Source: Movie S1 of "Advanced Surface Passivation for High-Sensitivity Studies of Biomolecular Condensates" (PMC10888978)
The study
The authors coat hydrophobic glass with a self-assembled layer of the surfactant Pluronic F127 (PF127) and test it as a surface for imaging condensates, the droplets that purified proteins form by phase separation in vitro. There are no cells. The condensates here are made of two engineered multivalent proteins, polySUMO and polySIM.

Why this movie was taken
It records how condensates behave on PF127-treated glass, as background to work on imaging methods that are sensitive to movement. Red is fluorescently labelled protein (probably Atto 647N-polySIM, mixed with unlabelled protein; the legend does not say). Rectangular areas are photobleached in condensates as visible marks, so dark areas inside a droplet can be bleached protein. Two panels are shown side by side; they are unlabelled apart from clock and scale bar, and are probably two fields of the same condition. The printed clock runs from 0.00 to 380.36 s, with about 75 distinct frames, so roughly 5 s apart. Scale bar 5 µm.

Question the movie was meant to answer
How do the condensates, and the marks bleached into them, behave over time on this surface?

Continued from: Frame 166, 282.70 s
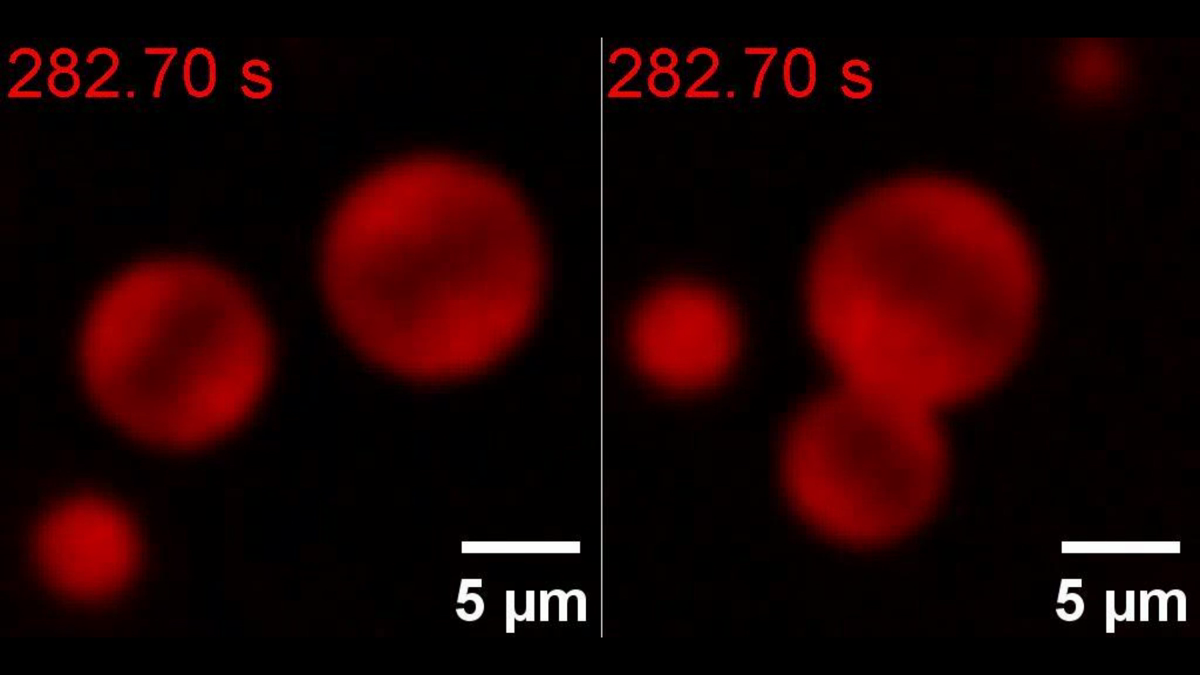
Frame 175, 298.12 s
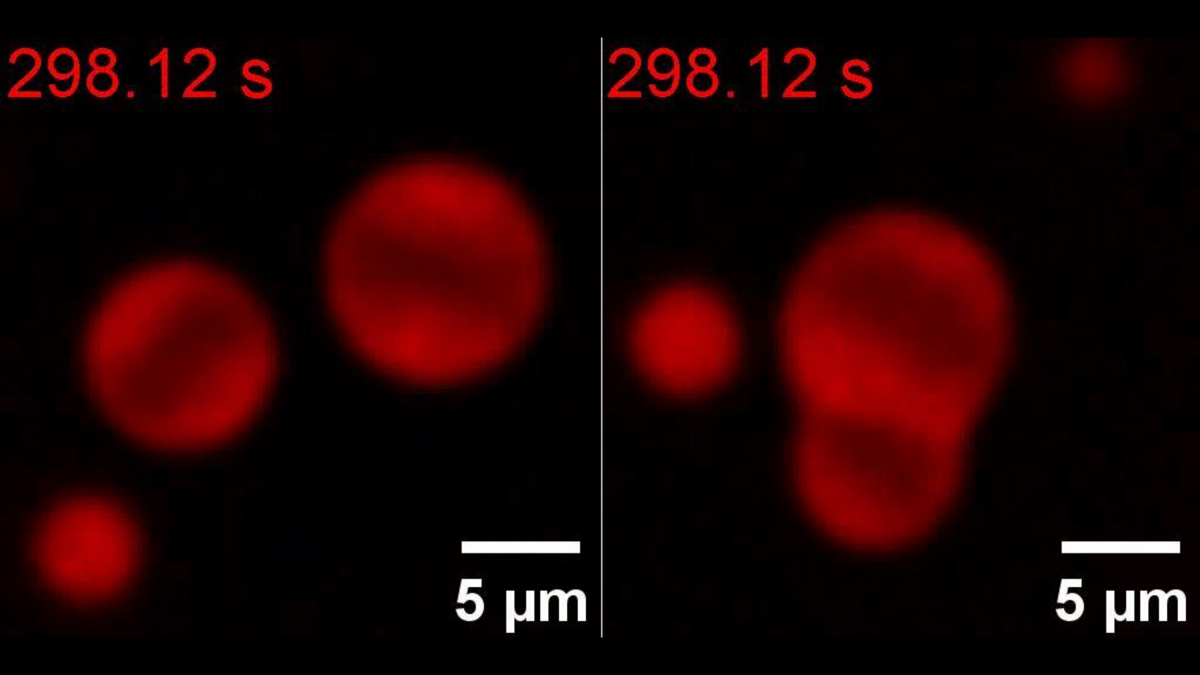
The right-field pair continues to fuse. The neck widens from about 4 to nearly 7 µm, close to the smaller droplet's full width, growing more slowly in the last 5 s, while the centres draw together from about 7.9 to 6.3 µm. Interfacial tension probably pulls in the curved notch; its right flank is already almost smooth, but the left remains sharp. The pair also pivots about 10° counterclockwise, carrying the larger mark with it.

The larger droplet travels about 1.8 µm, the smaller only about 0.5 µm. Fusion forces alone should move the smaller one more, so continuing drift or a surface contact under the smaller droplet probably contributes.

Bright protein from the larger droplet's cap meets the smaller one's bleached region at a distinct curved border. The protein therefore flows far enough to reshape the pair, yet diffuses little across the junction in 20 s.

In the left field, the largest condensate turns about 35° clockwise while its neighbour rocks counterclockwise and back, weakening the single-flow idea.

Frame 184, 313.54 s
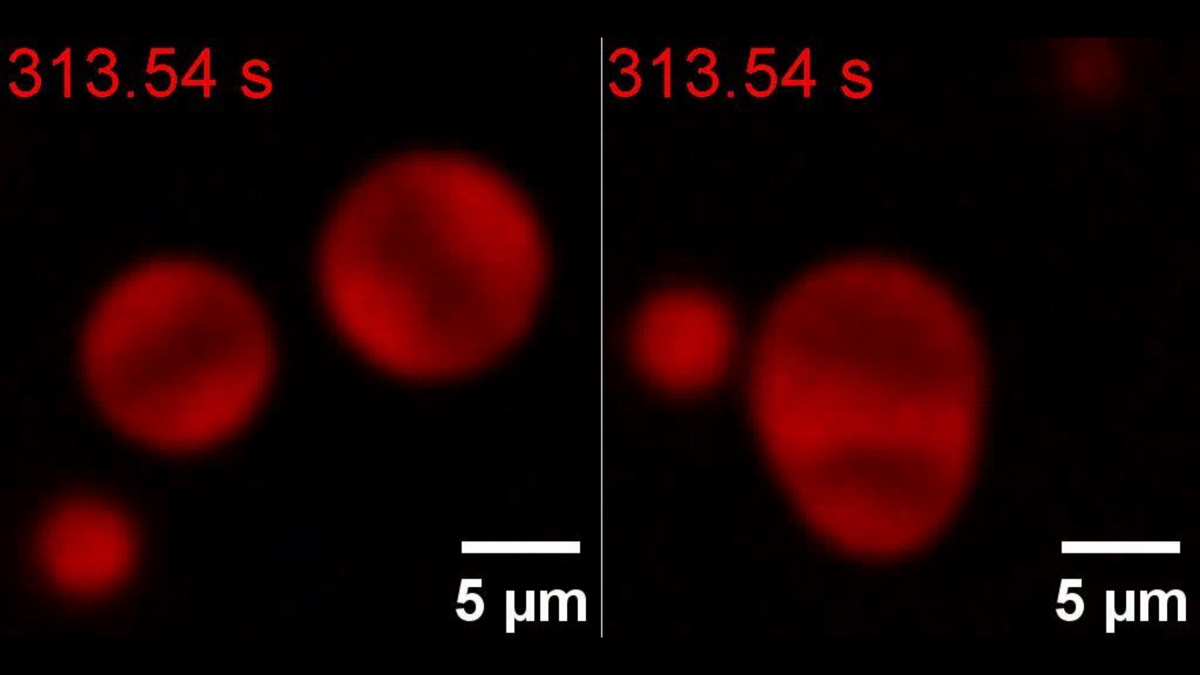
The fusing right-field pair has become one egg-shaped droplet. The left notch is shallow by 303 s, the flanks are nearly straight at 308 s, and the outline is convex all round by 313.54 s. Length falls from about 14.7 to 13 µm while the widest part stays near 10 µm; full rounding at constant volume should give about 11 µm. Interfacial tension probably still drives this, against the viscosity of the SUMO–SIM network.

The smaller droplet's mark changes from a slanted patch to a thin crosswise arc, and the bright layer spreads across the droplet. This suggests compression along the long axis with outward flow, so deformation now extends beyond the junction. The two bleached regions remain distinct: coalescence has reshaped the layers without mixing them.

The narrow end barely moves while the broad end advances almost 2 µm, keeping surface contact or continuing drift plausible.

In the left field, the largest condensate turns about 40° clockwise in even steps. Its neighbour nets roughly 10–15° clockwise, swinging about 30° at 303–308 s and partly back around it.

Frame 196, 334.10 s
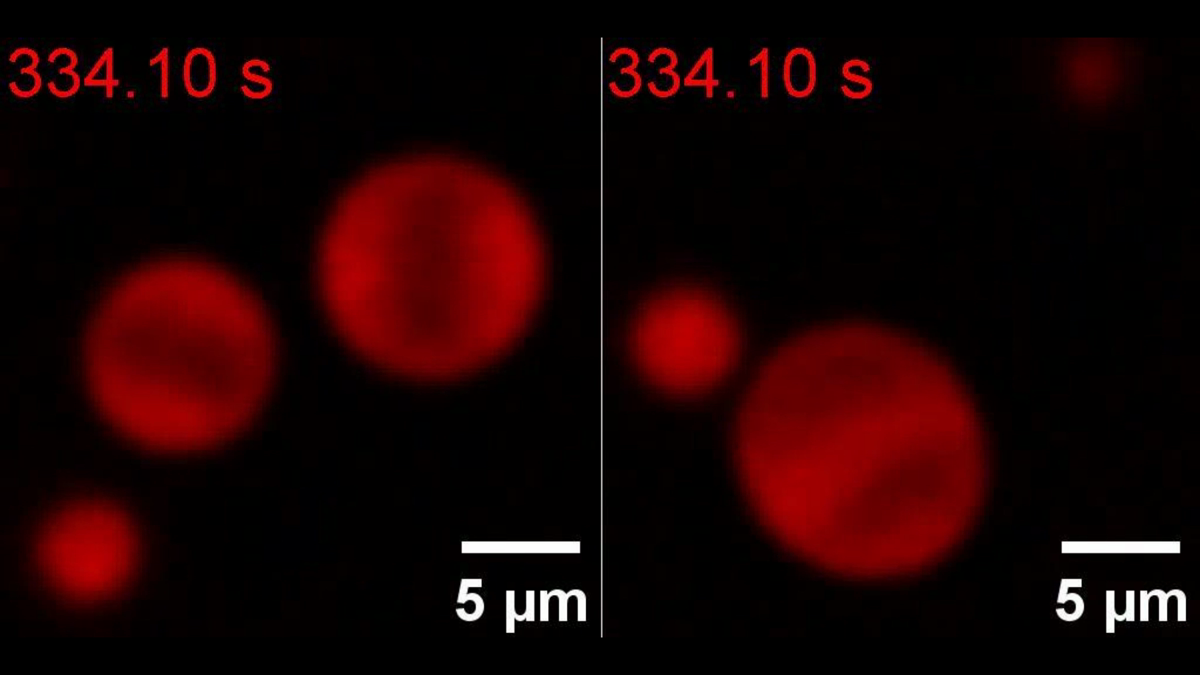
The right-field pair finishes fusing into one nearly round droplet. Its length falls from about 13 µm to 12.3 µm at 318 s and 11 µm at 329 s, then changes little, close to the 11 µm expected from pooling the two volumes. Rounding thus takes about 50 s from contact, longer than for the smaller pair, as expected when interfacial tension works against a viscous SUMO–SIM network.

The bleached layers keep their order and tilt with the long axis by about 35° counterclockwise, mainly at 319–329 s, so the whole droplet turns rather than stirring inside. Contrast between the layers softens but persists, so protein mixing lags well behind shape relaxation.

The droplet's centre also shifts about 2 µm toward its former narrow end, which itself now moves. That weakens my idea of a firm contact there. The small neighbour comes within about 0.5 µm but stays separate.

In the left field, the largest condensate turns about 40° clockwise, unevenly, and its neighbour about 50° clockwise, fairly steadily until 329 s.

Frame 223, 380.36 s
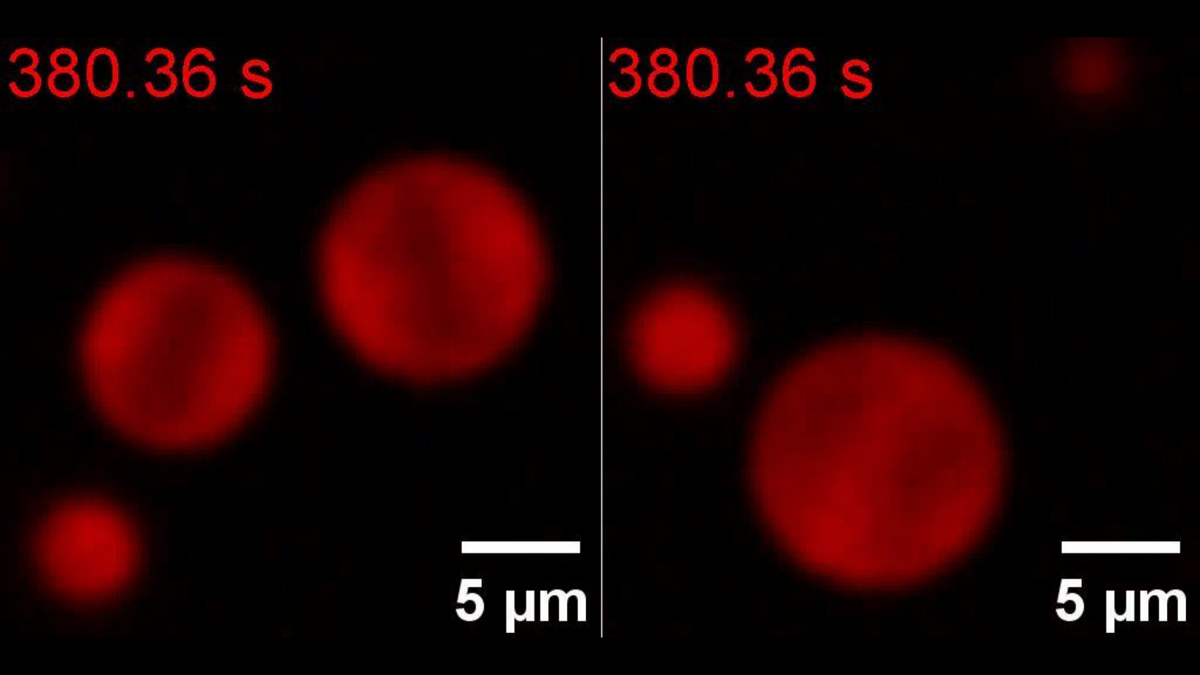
The largest left-field condensate makes its most sustained turn, about 160° clockwise by the smaller steps, with its mark passing from upright through horizontal and nearly back to upright. It has turned mainly clockwise since about 242 s, over a full turn in total. Thermal motion in water should give only about 25° here, so this revives a persistent torque, now opposite to the early spin. Its neighbour also turns about 90° clockwise, but in three bursts, at 339–344, 350–355 and 370–375 s, with pauses or small reversals between. A shared, slowly changing local flow would fit, though their unequal timing leaves this a guess.

The fused right-field droplet loses its last slight oval shape, and the gap to its small neighbour widens from about 1 to 2 µm. Its faint layers tilt clockwise, then apparently counterclockwise, losing much contrast after 355 s. Protein mixing probably contributes, as could tilting through the optical section.

Unmarked droplets stay brighter than marked ones, so protein passes between droplets slowly at most. Yet the left marked pair are about 15% brighter than just after bleaching, while an unmarked right-field droplet is about 15% dimmer. Unbleached protein from other depths in the same droplet could supply the gain, so some exchange through the dilute solution is neither shown nor excluded.

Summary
Multivalent polySUMO and polySIM probably crosslink through weak, reversible contacts into dense droplets, which here rest over hydrated PF127 on glass. For 20 s the condensates barely shift. By 25.70 s, bleaching stripes the four larger ones, revealing whole-droplet turning: the largest left-field condensate turns mainly counterclockwise until about 154 s, in increasingly irregular bursts, drifts back and rests, then turns steadily clockwise after 242 s, while its neighbour rocks and turns on its own schedule.

Travel is rarer. A small condensate crosses about 12 µm, reaches another by 205.60 s and fuses with it, and the pair is round by about 242 s. In the right field, the large condensate, nearly still for four minutes, slides after 262 s, touches its marked neighbour by 277.56 s and forms one nearly round droplet by about 329 s. Interfacial tension probably drives both fusions against a viscous protein network. The bleached layers deform and turn with the droplets but mix slowly, remaining faintly visible in the left field at 380.36 s.

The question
The movie answers this partly. Condensates on PF127 stay round, can rotate and sometimes travel, and coalesce as liquids. Their marks mostly turn as units (25.70–56.54 s, and through 380.36 s in the left field), so droplet motion dominates early and protein mixing only slowly softens them. Fusion at 277.56–334.10 s reshapes the marks without quickly blending them.

Rotation and travel part company. Apart from the traveller and the fusing pair, droplets shift only about 0.1–0.3 µm in 5 s, where thermal motion in water would give about 1 µm, and their wandering stays confined. In the same study's movie of anchored condensates, those with no anchors shift about 1.3 µm in 5 s, near thermal, while those at the two highest anchor densities are fixed. Strong, broad adhesion is therefore unlikely for droplets that turn or slide here, but weak, small or intermittent contacts probably hold most in place. There is no untreated-glass comparison, so the movie cannot show that PF127 causes the mobility. It also shows no side view of the contact, and tilting limits any measurement of diffusion.

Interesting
First, turning persists and reverses, beyond my estimate for thermal motion in water. Untethered FUS condensates also rotate persistently as whole bodies, and tethering largely stops it, which its authors attribute to thermal motion (PMC12262706). Here local flow or scanning-laser forces could supply torque; bleach heating alone should fade too soon. I am fairly confident of the rotation, less of its direction where a step approaches a quarter turn, and not of its cause. Tracer beads, a sealed chamber and varied laser power would separate these explanations.

Second, shape relaxes faster than protein mixes: the right-field pair rounds in about 50 s while its layers persist, and the left-field marks take roughly six minutes to lose about half their contrast. If cellular condensates behave similarly, fused droplets could briefly keep separate internal regions. I am confident of the order, less so of the rates. Fusing differently labelled droplets in 3D, across many sizes and SUMO–SIM affinities, would test it.

Third, unmarked droplets stay brighter than marked ones to the end, so protein exchange through the dilute solution is slow at most. The left marked droplets do regain about 15% of their post-bleach brightness, perhaps from unbleached protein at other depths. My confidence is moderate, because focus and droplet size affect brightness. Bleaching whole droplets and following recovery in 3D, with labelled polySUMO and polySIM separately, would measure exchange.

